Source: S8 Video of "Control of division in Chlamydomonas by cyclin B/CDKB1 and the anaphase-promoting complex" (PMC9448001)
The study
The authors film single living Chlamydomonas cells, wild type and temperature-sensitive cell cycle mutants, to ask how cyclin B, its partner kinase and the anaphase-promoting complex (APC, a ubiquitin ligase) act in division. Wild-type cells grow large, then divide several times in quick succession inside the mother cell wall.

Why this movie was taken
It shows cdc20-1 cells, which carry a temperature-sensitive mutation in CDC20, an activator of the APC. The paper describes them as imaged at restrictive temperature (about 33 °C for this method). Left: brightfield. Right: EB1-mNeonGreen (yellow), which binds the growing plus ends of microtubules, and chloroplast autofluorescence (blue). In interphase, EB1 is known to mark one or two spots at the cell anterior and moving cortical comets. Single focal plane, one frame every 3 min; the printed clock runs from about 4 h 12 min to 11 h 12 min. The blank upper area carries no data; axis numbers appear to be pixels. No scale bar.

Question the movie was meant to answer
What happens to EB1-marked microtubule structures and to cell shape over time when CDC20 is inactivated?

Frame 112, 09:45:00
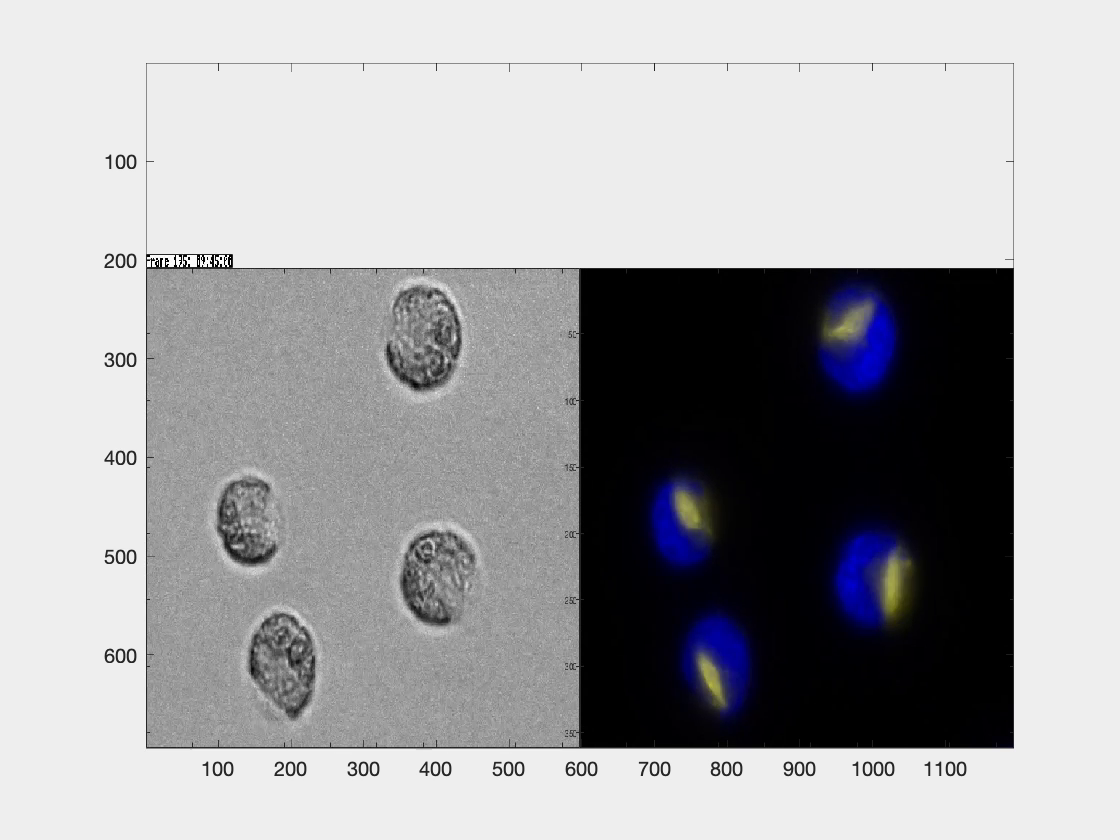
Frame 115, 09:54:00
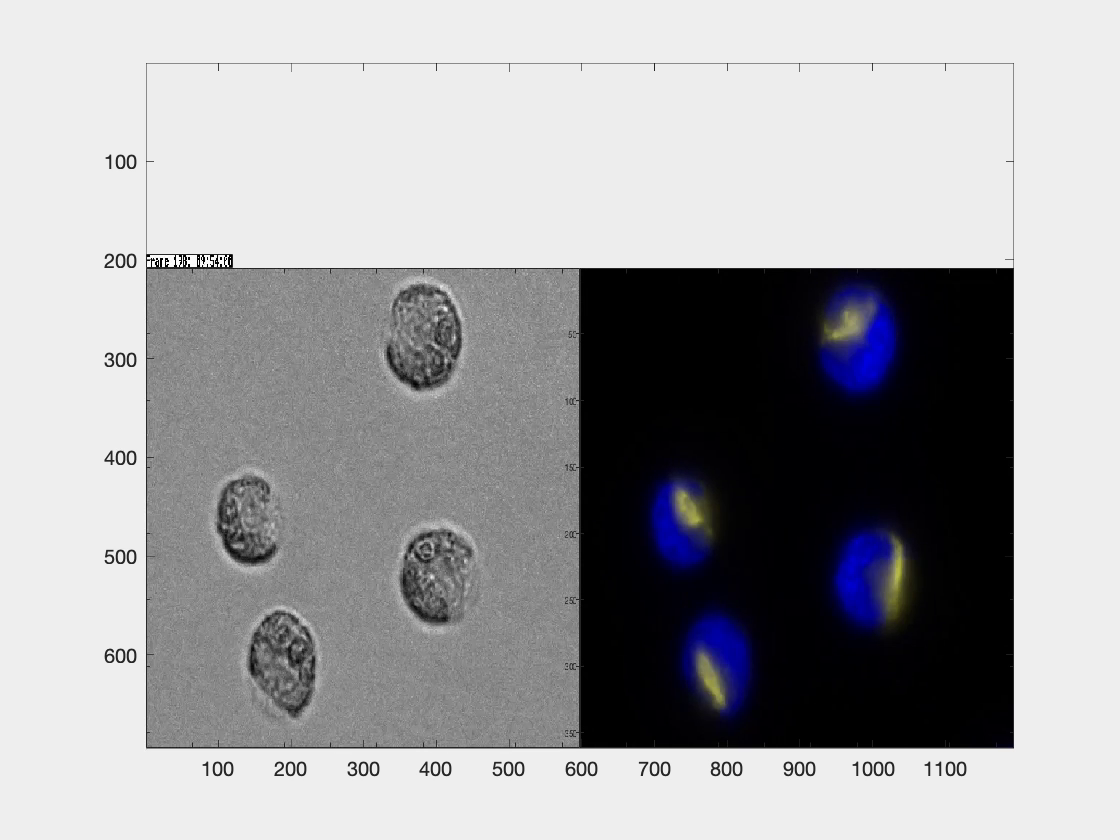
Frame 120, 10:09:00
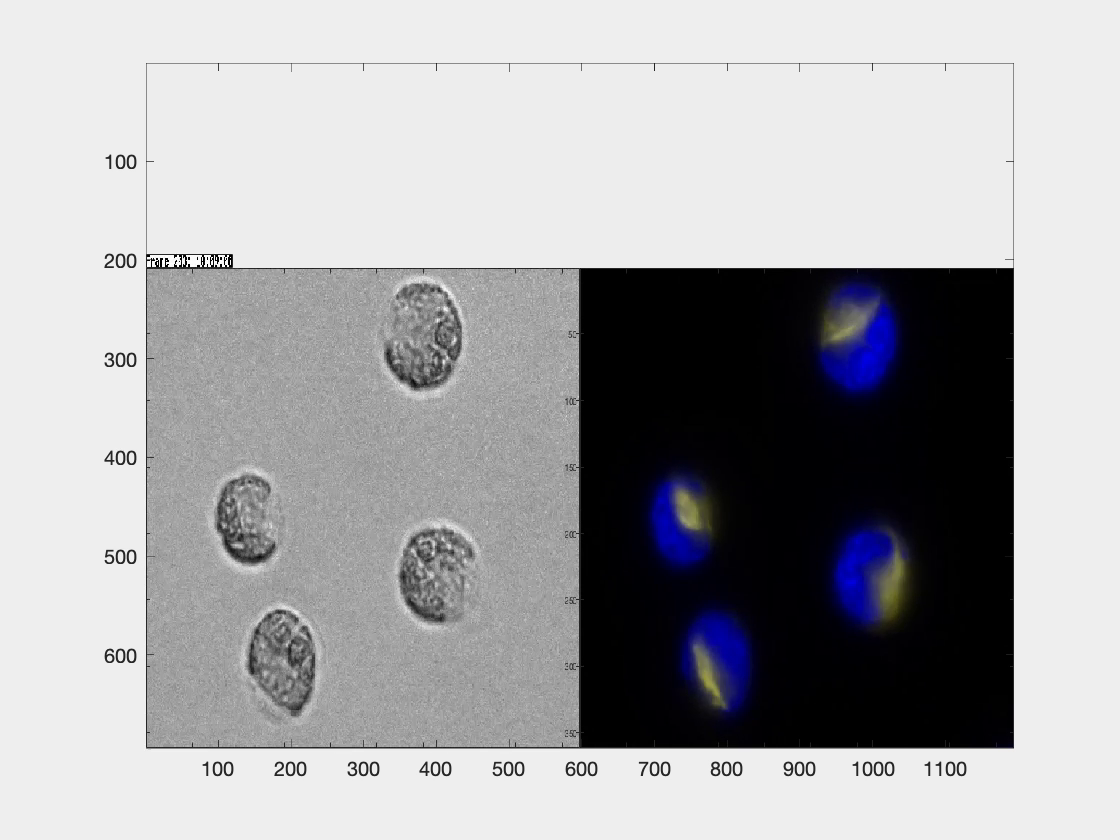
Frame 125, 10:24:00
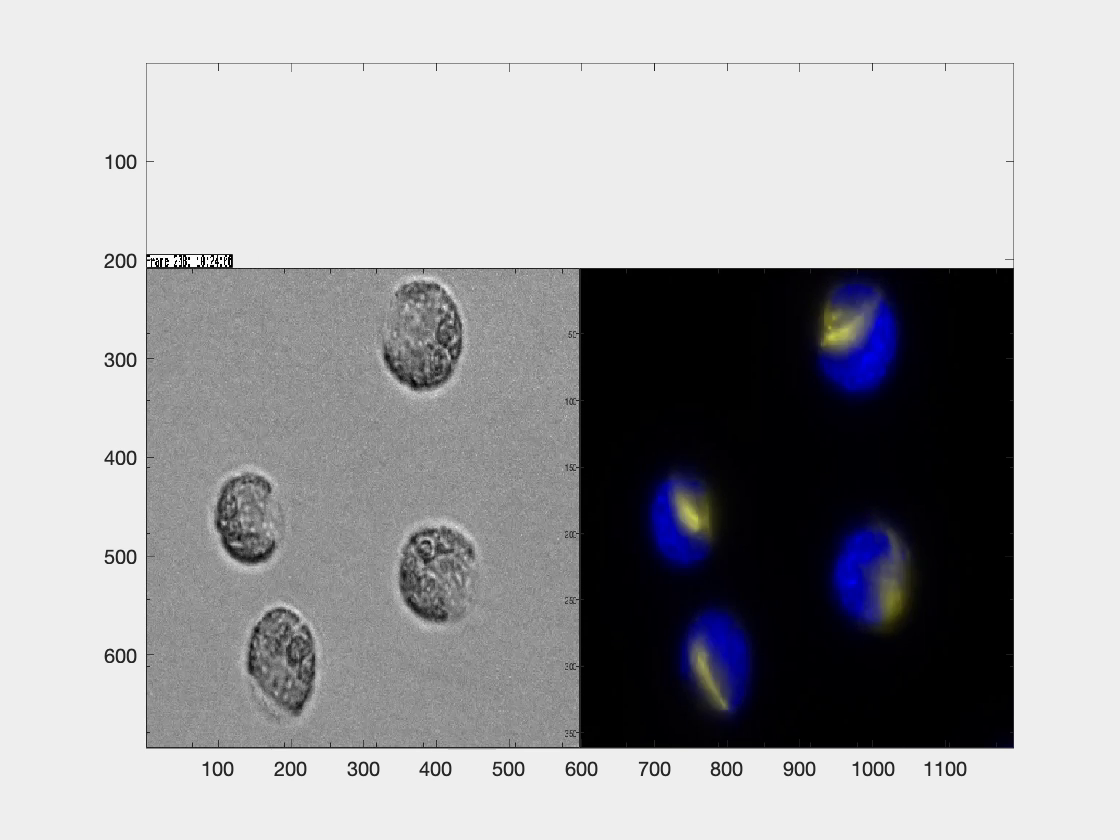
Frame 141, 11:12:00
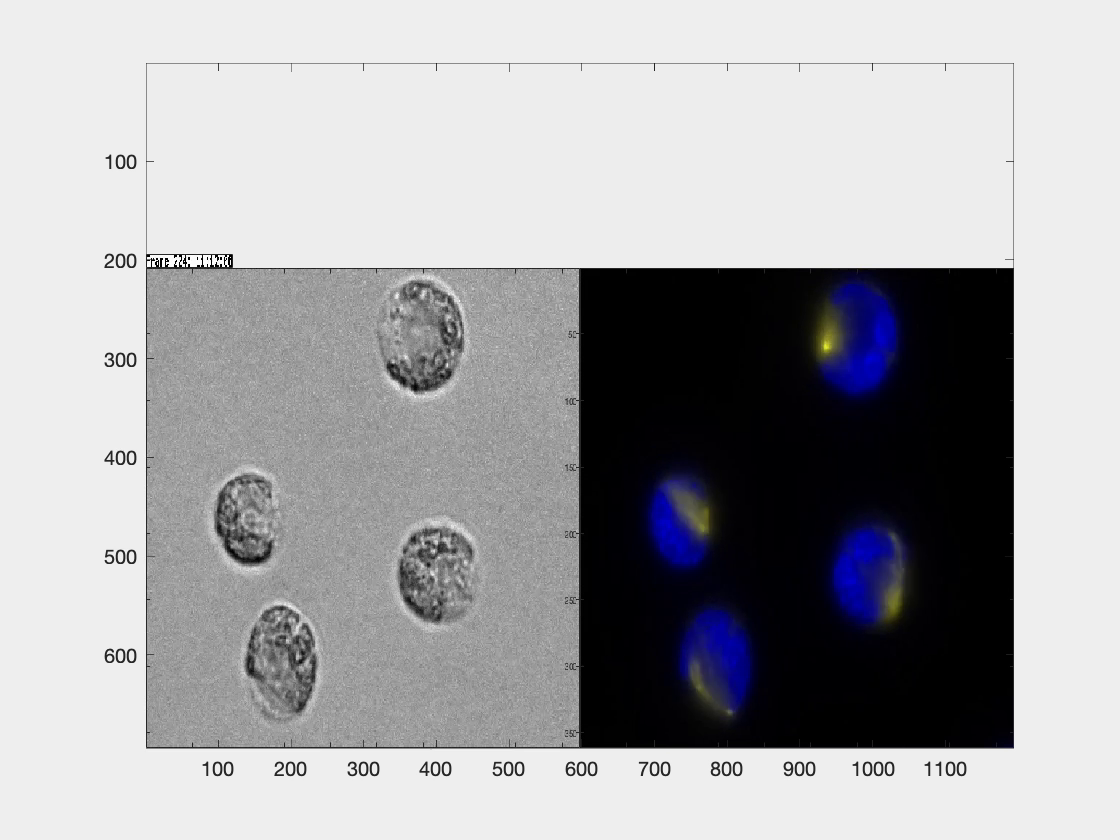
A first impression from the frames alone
A three-hour mitotic array gathers into a band, curls and collapses to one anterior focus without division. Seen: EB1 gathers along the chloroplast boundary (frame 125), curves into a hook-like band (frame 129), and by frame 131-133 is one bright focus at the anterior edge, the side of the interphase focus. The focus persists to the end with some surrounding haze. The other three cells, including two that entered mitosis earlier, keep extended arrays. Inference: the cell may have slipped out of mitosis without APC-CDC20, for example by slow cyclin B loss or another APC activator. A single focus would then suggest that the poles came back together or never stayed apart. Spindle collapse to a monopole while still mitotic is an equal alternative.

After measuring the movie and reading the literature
One CDC20-mutant algal cell appears to quit mitosis undivided
After about three hours stuck in division, one of four algal cells with a faulty CDC20 gene lost its spread-out microtubule array within three minutes, kept a single bright spot at its front with a partial return of signal at the cell edge, and showed no division in the half hour left of filming.

The claim rests on 1 of 4 cells, and the tests that would decide it (cyclin B, DNA, nuclear envelope, pole count, z-stack) cannot be run on this movie.

Chlamydomonas cells without working CDC20 build a spindle and stay in mitosis. Interphase cells carry an anterior EB1 focus and cortical comets; the paper reports that comets vanish with the spindle and, in cdc20-1, permanently.

The top cell forms its spindle at frame 72. The array spreads, as in its neighbours, gathers into a band and bends into a hook (frames 123-130). Between frames 130 and 131 it is gone and one focus stands on the anterior side. The area holding half the EB1 signal drops from 841 to 496, then 377 px. The red-channel correlation for this step is 0.697, against a median of 0.984. The other three cells keep extended arrays to the end. The first reader's description is right.

EB1 in the other cells dims by 24-35% at 131 and rebounds at 133, so gain or illumination is unstable. This forbids comparing brightness but cannot move signal. Rotation of the cell is unlikely: pyrenoid and chloroplast keep their places.

The added test is the far rim. Its EB1 contrast is 5.98 in interphase, 0.14 in early mitosis, 1.26 in mid-arrest, 0.12 just before collapse and 4.59 at frames 133-141. So a cortical feature of interphase returns strongly after the collapse, though some had reappeared before it, and it is an arc with patches. The left cell shows no return; the right is too weak to decide and the bottom unreadable. A clear central zone appears with the collapse and no furrow follows in 30 min.

Slippage out of mitosis is the best reading (about 65%). A mitotic monopole, light damage (the cell stops growing and loses some chloroplast signal) and tilt remain. The end state resembles cycb1-5 cells, but cyclin B loss is untested, and Fig 3 shows cyclin B staying high for hours in another APC mutant. The allele may be leaky, so 'without APC-CDC20' is not shown; nor is rejoining of poles.

The paper's plotted cells end at 100 min, earlier than this event. It mentions 4C escapers in bulk cytometry, which this cell may show live. Fission yeast lacking the CDC20 homologue also leave the arrest, but divide. This is a new case of a known kind. Long filming of many cdc20-1 cells with tagged CYCB1 and a DNA marker would decide it.

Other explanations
1. Collapse to a monopole while still mitotic: about 13%. For: bright focus with broadening haze; cyclin B unknown. Against: rim EB1 returns most strongly after collapse.
2. Phototoxic or failing cell: about 12%. For: the paper reports killing by imaging light; area stops rising (8,667 at 131 to about 8,450 px), chloroplast signal falls about 12%, granules appear. Against: a discrete focus and rim signal persist for 30 min.
3. Rotation or tilt out of the single focal plane: about 6%. For: one plane only; chloroplast correlation 0.991 is this cell's minimum. Against: pyrenoid and chloroplast outline keep their places; neighbours show no focus change at 131. Tilt of the array alone is not excluded.
4. Display artefact: about 2% for the shape change. Gain does shift at 131 and 133, but gain cannot move signal to a focus.
Remaining 2%: other.

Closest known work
PMC9448001 (opened; source): same mutant; bulk 4C escapers; no live escape in the parts read; calls comet suppression permanent. PMC9340479 (opened, passages; nearest outside paper): fission yeast depleted of the CDC20 homologue Slp1 arrest only transiently and most undergo cytokinesis without cyclin B degradation. Same: leaving a CDC20-loss arrest. Different: they divide; this cell does not in the time filmed. PMC3305350 (not opened, abstract): slippage in yeast via APC-Cdh1. PMC7098889 (not opened, abstract): slippage in human cells through checkpoint weakening. PMC3149067 (not opened, abstract): long metaphase arrest, including CDC20 depletion, leads to chromatid scattering. Left as new: a live example, in one green algal cell, of array collapse with interphase-like EB1 and no furrow. The searches found no Chlamydomonas report, but covered titles and abstracts only.

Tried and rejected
First intensity plot for the top cell was spoiled by the panel border (constant 229 in the box; its chloroplast total is affected only slightly); redone inside the border and cell mask. A wide posterior-rim measure mixed in array signal; replaced by a narrower sector with the interior subtracted and an angular map, which still fails for the bottom cell. Absolute EB1 comparison across frame 131 was dropped because of the common dimming. My earlier wording that rim EB1 returned 'only after' collapse was too strong: it had partly risen at 100-118. S7 showed no collapse but is too short to count.

